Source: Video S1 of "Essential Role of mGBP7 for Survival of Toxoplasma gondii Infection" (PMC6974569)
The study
The authors ask what mGBP7, a mouse guanylate-binding protein (a GTPase induced by interferon gamma), does during infection with the intracellular parasite Toxoplasma gondii. They use mice and cells lacking mGBP7, and cells in which the protein is put back with a fluorescent tag. The parasite lives in the host cell inside a parasitophorous vacuole. Earlier work had placed mGBP7 in vesicle-like structures in the cytosol of interferon-treated cells.

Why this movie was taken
It is the basic live recording of mGBP7 in infected cells. Mouse embryonic fibroblasts lacking their own mGBP7 carry GFP-mGBP7 (green). They were treated overnight with interferon gamma and infected with T. gondii strain ME49 expressing mCherry (red). Single panel, confocal at 37°C; a z-stack was recorded every 5 to 10 s and shown as a maximum intensity projection. The clock at lower right starts at 0:00:00 and runs for more than an hour; the time between infection and the start of recording is not stated. Scale bar 5 µm.

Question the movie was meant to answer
Does the distribution of mGBP7 in the cell change during infection, and if so, where and when relative to the parasite?

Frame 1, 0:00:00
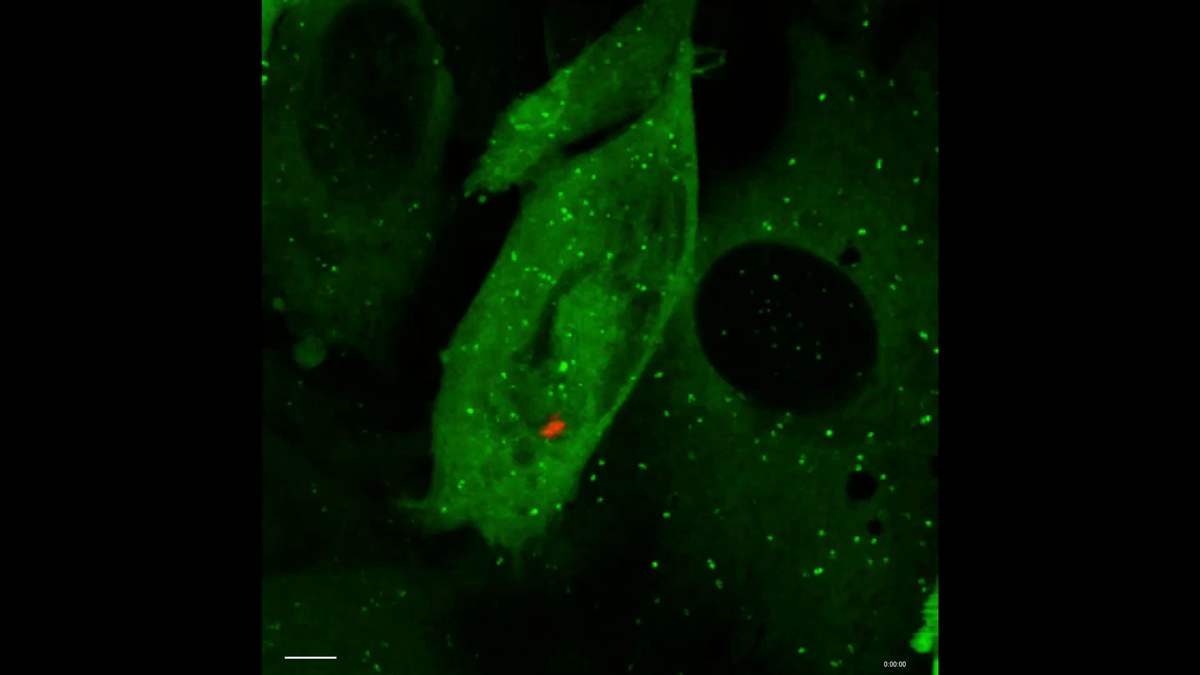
These fibroblasts have been put on alert by interferon gamma, and one of them appears to hold a single *Toxoplasma* that mGBP7 has not yet singled out. Guanylate-binding proteins are large GTPases. Others in the family are known to bind GTP, assemble on membranes and attack the parasitophorous vacuole, the host-derived membrane in which the parasite shelters from lysosomes and draws nutrients. GFP-mGBP7 is the only mGBP7 in these cells, so its signal reports the whole pool.

That pool is split in two: a diffuse cytosolic fraction, and many discrete puncta that fit the vesicle-like structures described earlier. The neighbour's large nucleus excludes the diffuse protein; the few puncta over it probably lie above or below it, since the z-stack is projected. Expression differs between cells, and the elongated central cell has much more diffuse protein than its neighbours.

The mCherry parasite lies within that cell's outline, though a projection alone cannot prove it is inside. It is compact, about 2–3 µm across, perhaps seen partly end-on. Puncta lie nearby, but no mGBP7 rim surrounds it, and they are just as common in cells without a visible parasite. The test is whether mGBP7 leaves this dispersed state for the vacuole, and whether it stops at the membrane or goes further.

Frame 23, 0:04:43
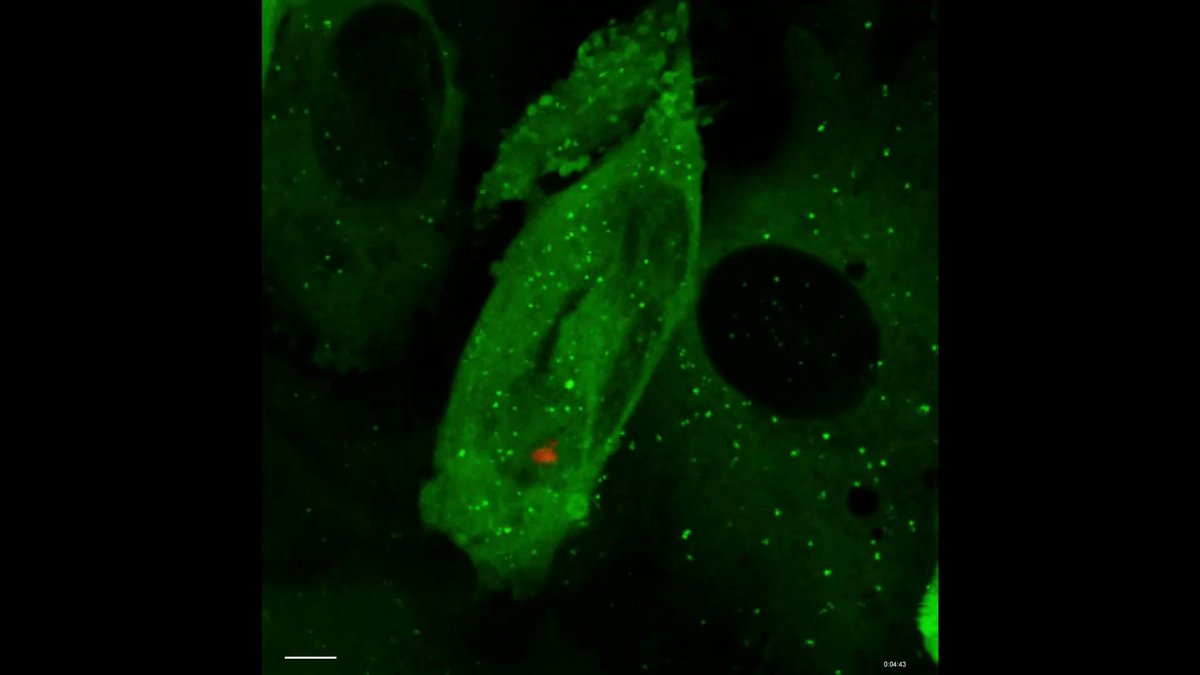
In these first five minutes mGBP7 stays in its dispersed state and does not gather on the parasite. The puncta shift and reshuffle between frames, as mobile vesicles or protein assemblies would. Some pass near *Toxoplasma*, but none build up into a rim, and the diffuse pool shows no obvious depletion. Either this vacuole has not yet been recognised, or mGBP7 needs upstream factors that have not arrived; in other work, IRG proteins and autophagy proteins help load GBPs onto vacuoles.

The host cell itself is moving. Its parasite-bearing end advances a few micrometres, and the parasite shifts about 2–3 µm the same way, as does a large bright punctum near it, while the neighbour's nucleus barely moves. That shared drift suggests the parasite is being carried in the cytoplasm, strengthening the case that it is inside. The far end becomes studded with small GFP-filled knobs late in the interval, probably blebs or ruffles from cortical actomyosin activity, though light stress is possible.

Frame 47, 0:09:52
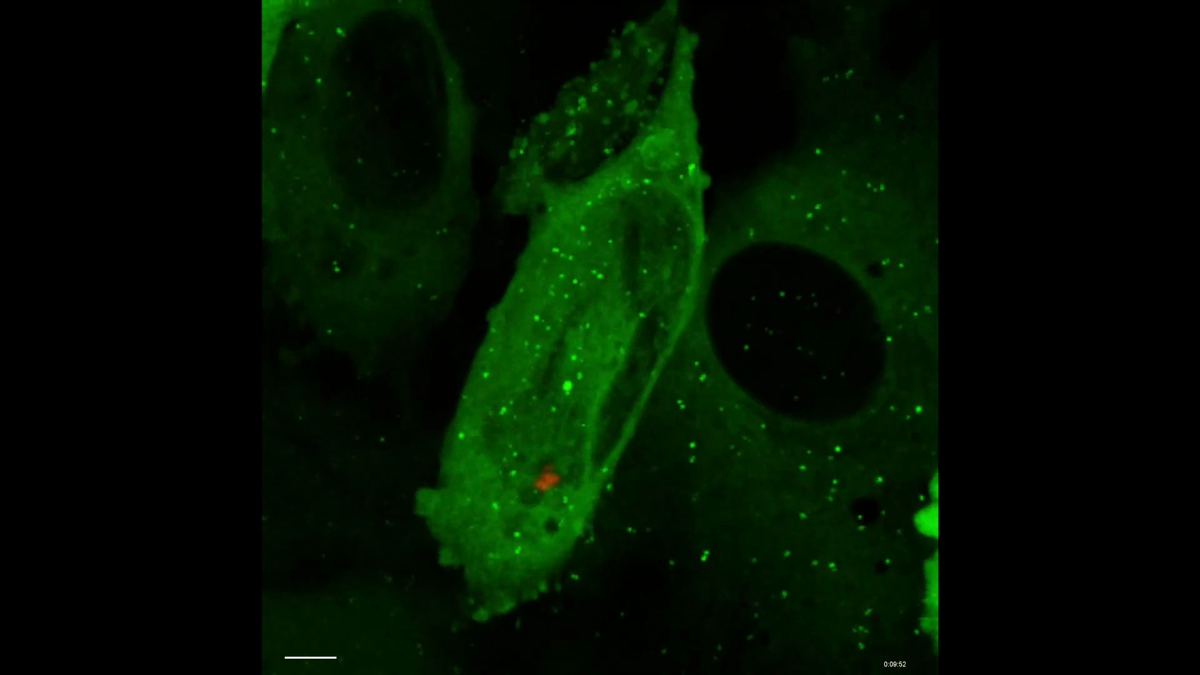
MGBP7 still ignores the parasite ten minutes in; what changes most is the host cell's shape. No rim forms around *Toxoplasma*, and the puncta remain scattered through both this cell and its neighbours, so the delay in recognition continues.

The fibroblast's rear flap draws in and loses diffuse signal while its knobs persist, consistent with cytosol draining from a thinning sheet rather than mGBP7 being destroyed. Bright folds build where the flap joins the cell body, peak around 8 to 9 minutes and then collapse, leaving a faint rounded profile. This is probably a ruffle or bleb subsiding, with GFP concentrated by local thickness rather than by targeting. A neighbour at the field's edge also bulges, so this activity need not reflect infection.

The front advances, and the parasite moves about 2.5 µm with it, alongside a newly visible GFP-excluding vacuole. The large punctum I earlier grouped with the parasite now stays put, so the drift is local to the front cytoplasm, still consistent with an intracellular parasite.

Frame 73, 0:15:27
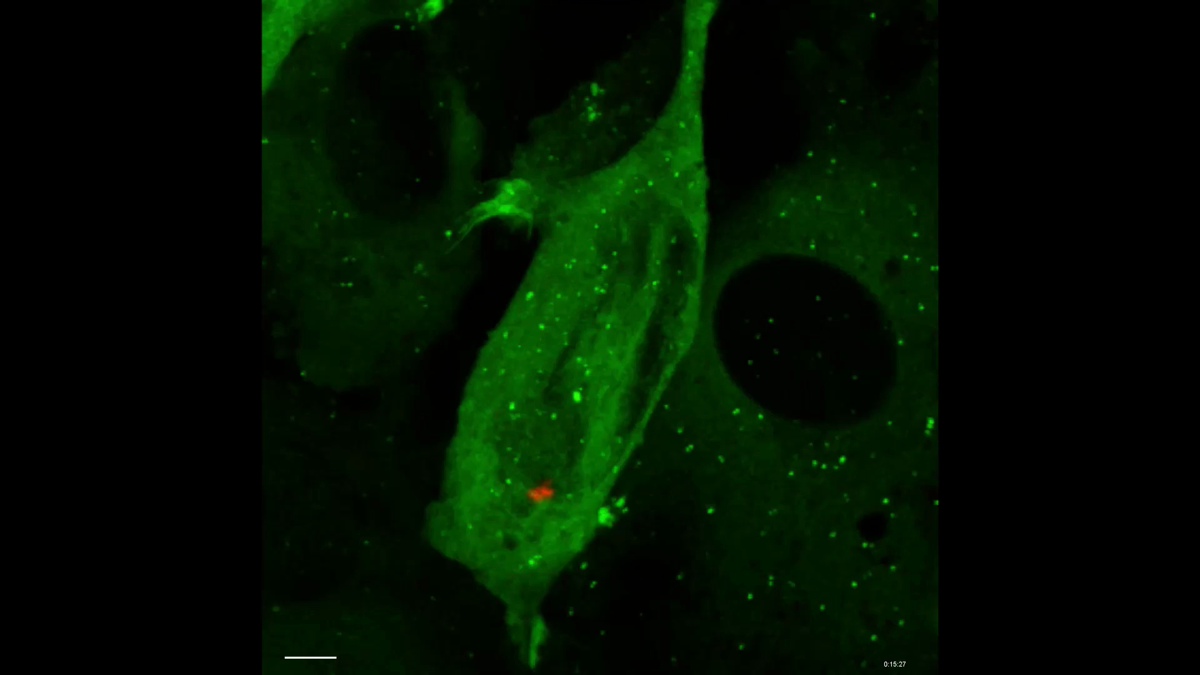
MGBP7 still does not recognise this parasite at fifteen minutes. *Toxoplasma* has no rim or cluster of puncta, and the puncta stay dispersed in the infected fibroblast and its neighbours. Delayed or absent loading both remain possible.

The host cell continues to remodel its edges. The large ruffle near the flap briefly re-forms and subsides, and a side protrusion toward the neighbour's nucleus appears and withdraws within about a minute. Later, a spiky, bright protrusion grows from the flap's corner, and the opposite pole tapers into a narrow process, probably through actin assembly and cortical contraction. Cytosolic GFP-mGBP7 fills these structures, so their brightness need not mean recruitment. The flap loses most of its knobs and dims further. With both poles now narrowed, my earlier "front" and "rear" labels look too firm.

The parasite moves only about 1–2 µm, partly matching drift shared with the neighbour's nucleus, so this interval adds little evidence for intracellular transport.

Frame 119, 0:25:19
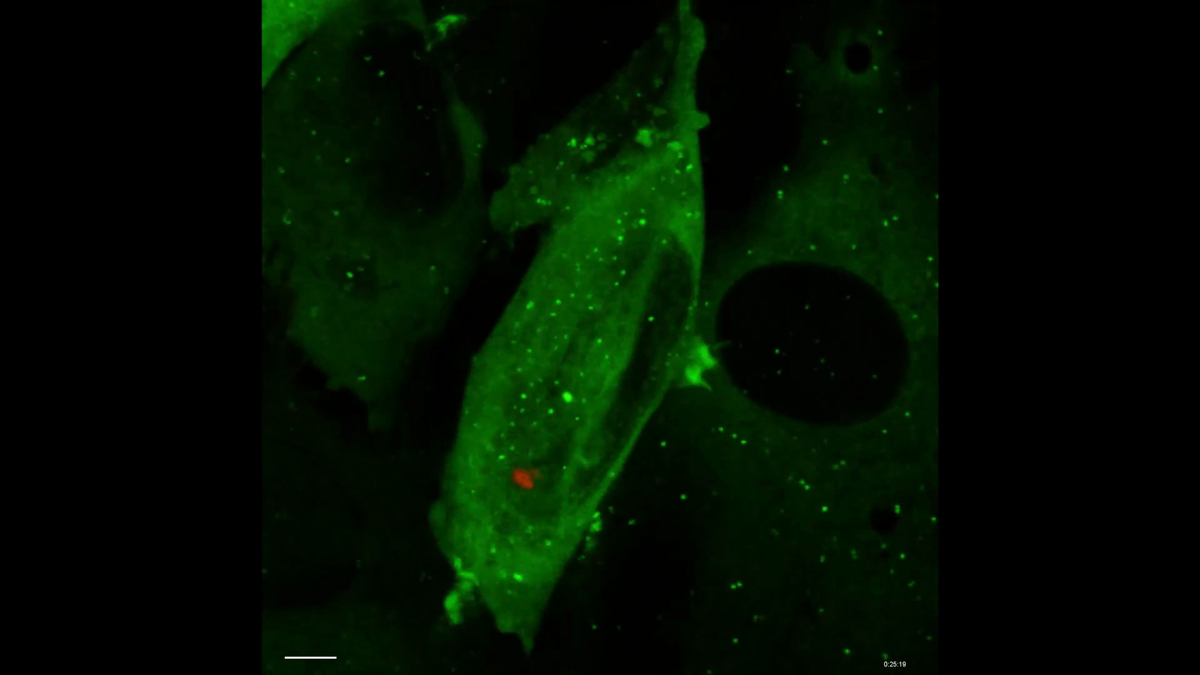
MGBP7 remains dispersed at 25 minutes, while the cells' surfaces ruffle and apparently engulf fluid. *Toxoplasma* changes its apparent orientation and shifts about 2 µm, but it gains no mGBP7 rim or persistent cluster of puncta. Recognition is still delayed or absent.

The neighbour gives the clearest clue to the edge activity. It raises a curved, cup-like fold near 18:40, and by 20:23 a round, GFP-excluding vacuole almost 3 µm across occupies the same place and persists. This is probably macropinocytosis, in which an actin-driven ruffle closes around extracellular fluid. The parasite's host ruffles persistently at its parasite-bearing pole, where several vacuoles appear and later become hard to see, and its side protrusion grows and withdraws repeatedly. Its flap, which had been losing cytosol, refills at about 17 to 20 minutes to nearly twice its lowest signal and then dims again, so the thinning is reversible and not a one-way withdrawal.

The earlier bright folds now look more like ruffles than blebs. The neighbour's new vacuole shows only a faint halo, which may be surrounding cytosol, so a large vacuole alone does not visibly trigger strong mGBP7 loading.

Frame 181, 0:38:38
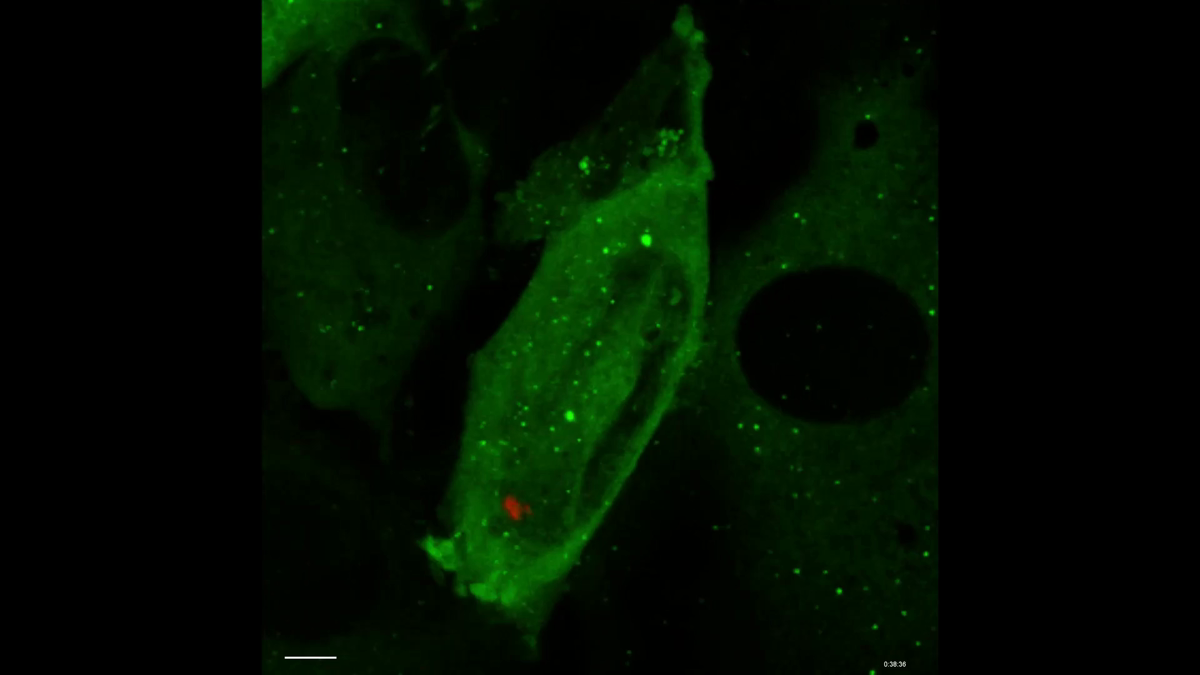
MGBP7 is clustering elsewhere in the infected fibroblast while still ignoring the parasite at about 38 minutes. A small punctum near the flap, far from *Toxoplasma*, becomes one of the cell's largest and brightest between roughly 25 and 30 minutes, then persists. Vesicles may have fused or tethered there, or mGBP7 may have assembled further; its cargo is unknown. The parasite drifts about 3 µm toward the ruffling pole and keeps a fainter side lobe, but gains no rim, so dispersed puncta can enlarge without visible vacuole recognition.

That pole ruffles in bursts, with spikes and sheets around 30 to 32 minutes, curled folds at 34, a lull at 36 and renewed folds by the end. The neighbour's vacuole travels about 7 µm toward the nuclear region while the nucleus itself barely shifts that way. This inward transport strengthens the macropinosome interpretation, and the vacuole still acquires no strong mGBP7 coat.

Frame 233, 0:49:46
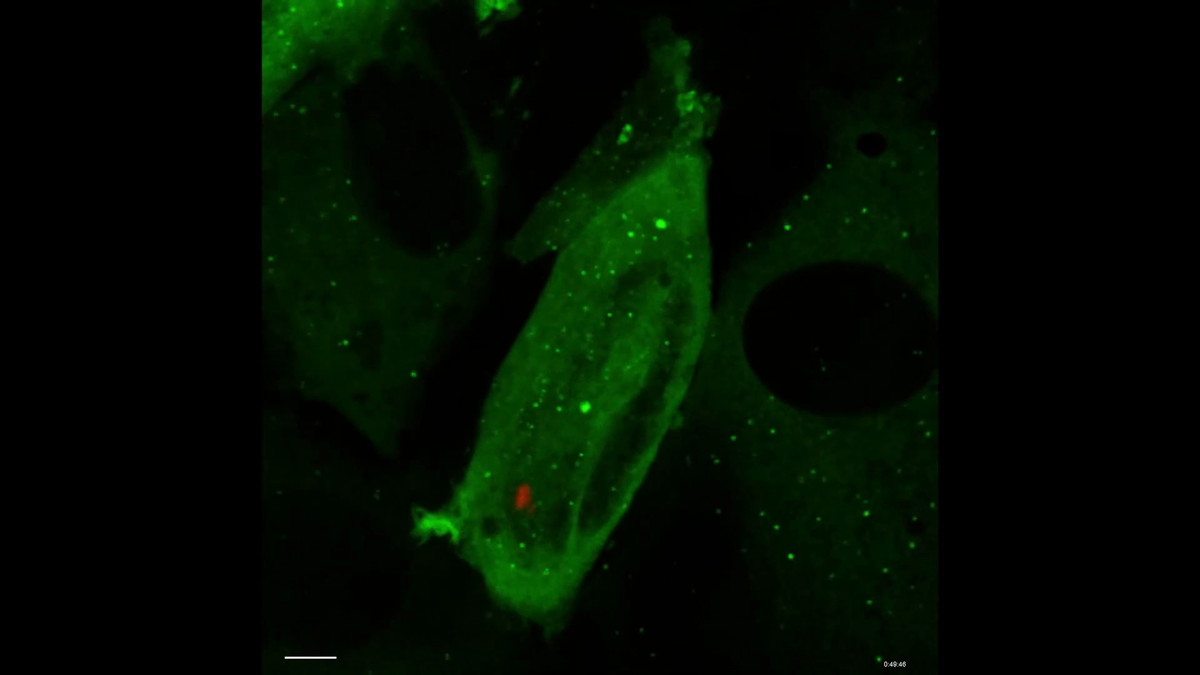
MGBP7 still leaves the parasite alone at nearly 50 minutes, even as the host cell probably keeps taking up fluid beside it. *Toxoplasma* gains no rim, and no puncta stay docked on it. It shifts only about 1–1.5 µm, in the same direction and by about the same amount as the two largest mGBP7 puncta, so it is essentially parked in the cytoplasm. Those puncta persist without obvious further growth, which suggests stable compartments or assemblies rather than mGBP7 on its way to the vacuole.

A GFP-excluding vacuole, roughly 2 µm across, is already clear beside the parasite by 39:55, and a smaller one lies just inside the ruffling edge. Both therefore precede the side ruffle that stands there at 40:32 and has subsided by 42:15, so that ruffle cannot be their source. They could be macropinosomes from earlier ruffling, but no cup is seen closing into either. The larger vacuole remains a few micrometres from the parasite as a new side ruffle rises at the end. Neither it nor the neighbour's vacuole, whose inward travel has slowed to about 2 µm, acquires a strong mGBP7 coat.

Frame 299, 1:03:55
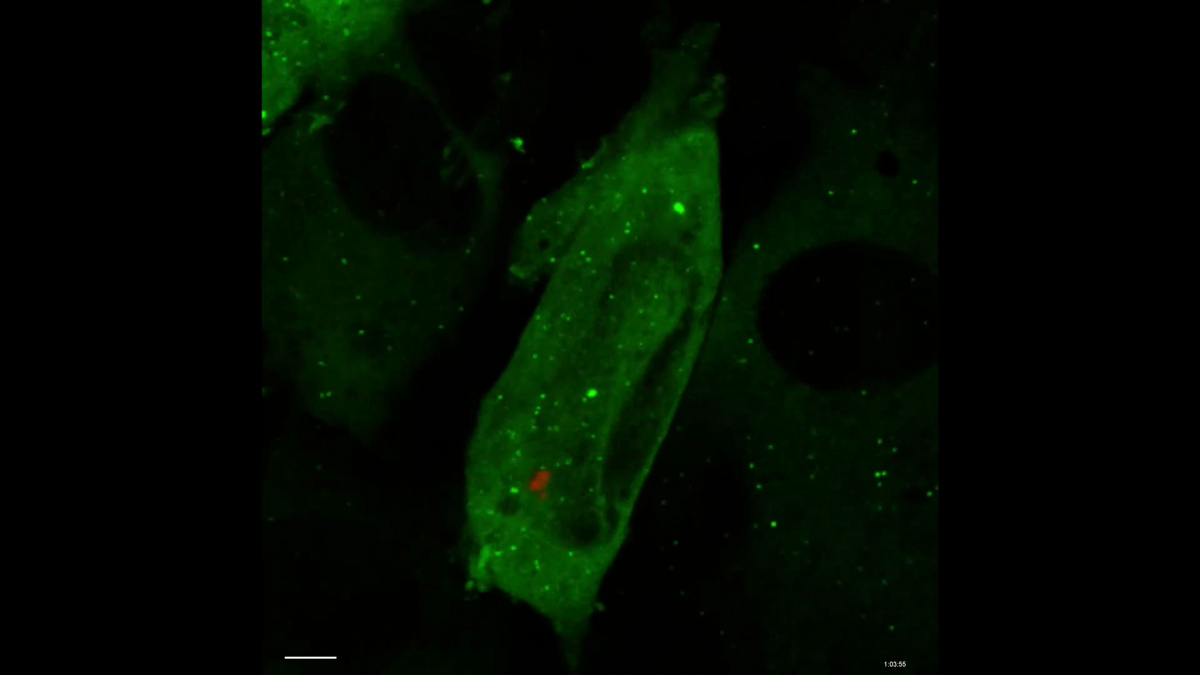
MGBP7 still spares this parasite at nearly 64 minutes, while its host resumes ruffling and probably drinking at both poles. *Toxoplasma* keeps its compact body and small side lobe without gaining a rim. Its roughly 2 µm shift resembles that of a large mGBP7 punctum and the neighbour's nucleus, so it is mostly shared drift.

The flap supplies the host's best example of uptake. A ring-like fold stands at its corner at about 58 to 59 minutes, and by 59:50 a round, GFP-excluding vacuole about 2 µm across lies in the same corner and persists, the sequence expected of macropinocytosis. The flap also refills with cytosolic protein. At the parasite-bearing pole the side ruffle subsides by about 54 minutes, and the pole then tapers. At 1:01:33 another ring-like fold encloses a dark lumen there; it has crumpled by the end without a clearly resolved new vacuole.

The vacuole beside the parasite lasts throughout without a coat, but from about 1:00:40 one bright mGBP7 punctum sits at its rim and moves with it, so contact by a single punctum need not spread into a coat. The neighbour's vacuole closes about 4 µm of its distance to the nucleus, also without a strong mGBP7 coat.

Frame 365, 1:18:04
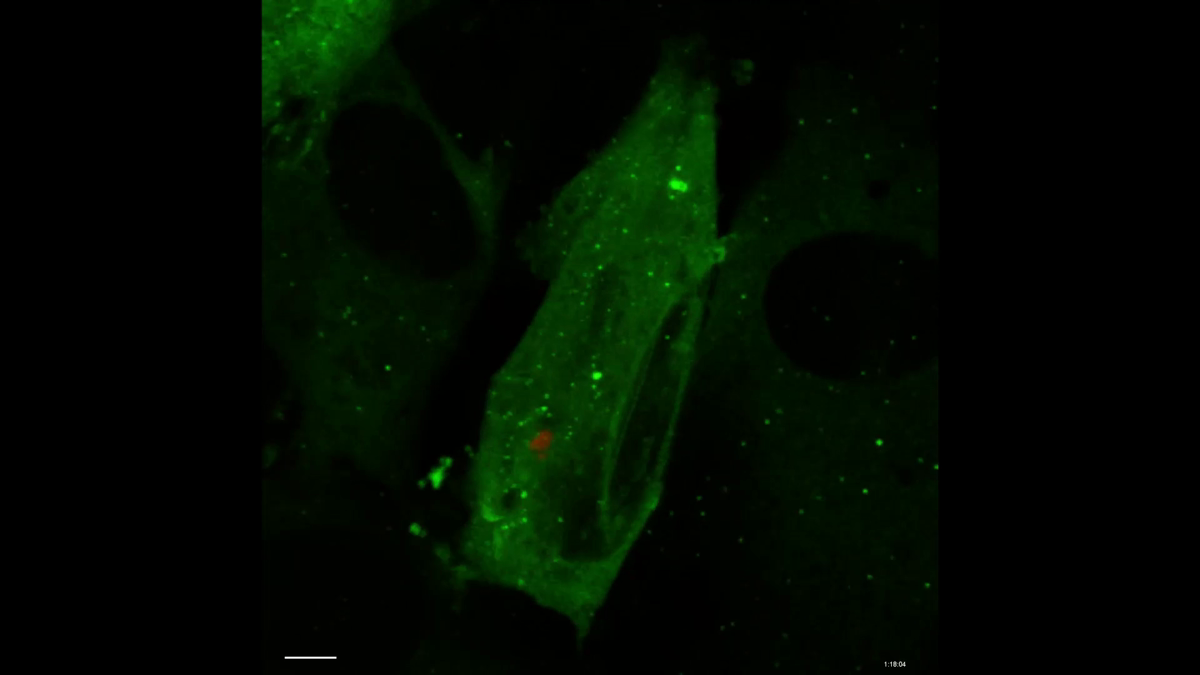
MGBP7 still has not coated the parasite at 78 minutes, though *Toxoplasma* is now shifting within its host's cytoplasm. It moves about 4 µm away from the nearby pole, while the two largest mGBP7 puncta move only about 2 µm the same way and the GFP-excluding vacuole beside it barely shifts. The separation grows from about 4 to 6.6 µm, which suggests inward transport or local cytoplasmic flow beyond shared drift.

The bright punctum at that vacuole's rim stays there for most of the interval, still without spreading. A second, smaller GFP-excluding vacuole lies just inside the ruffling edge from about 1:04 to 1:10, where the ring-like fold had stood, as expected if that fold had closed around fluid. By the end, several puncta and a short curved streak lie about 2–3 µm from the parasite, and an arc borders part of the nearby vacuole. These may be surface folds superimposed by the projection; they are not on the parasite. The flap's large punctum becomes bilobed after 1:15, probably two compartments tethering or one dividing.

The pole's folds subside by about 1:12, then frilly protrusions rise along the side and end as apparently separate fragments, while a ring-like fold forms on the opposite edge. The neighbour's vacuole approaches its nucleus further and becomes less distinct, still without a strong mGBP7 coat.

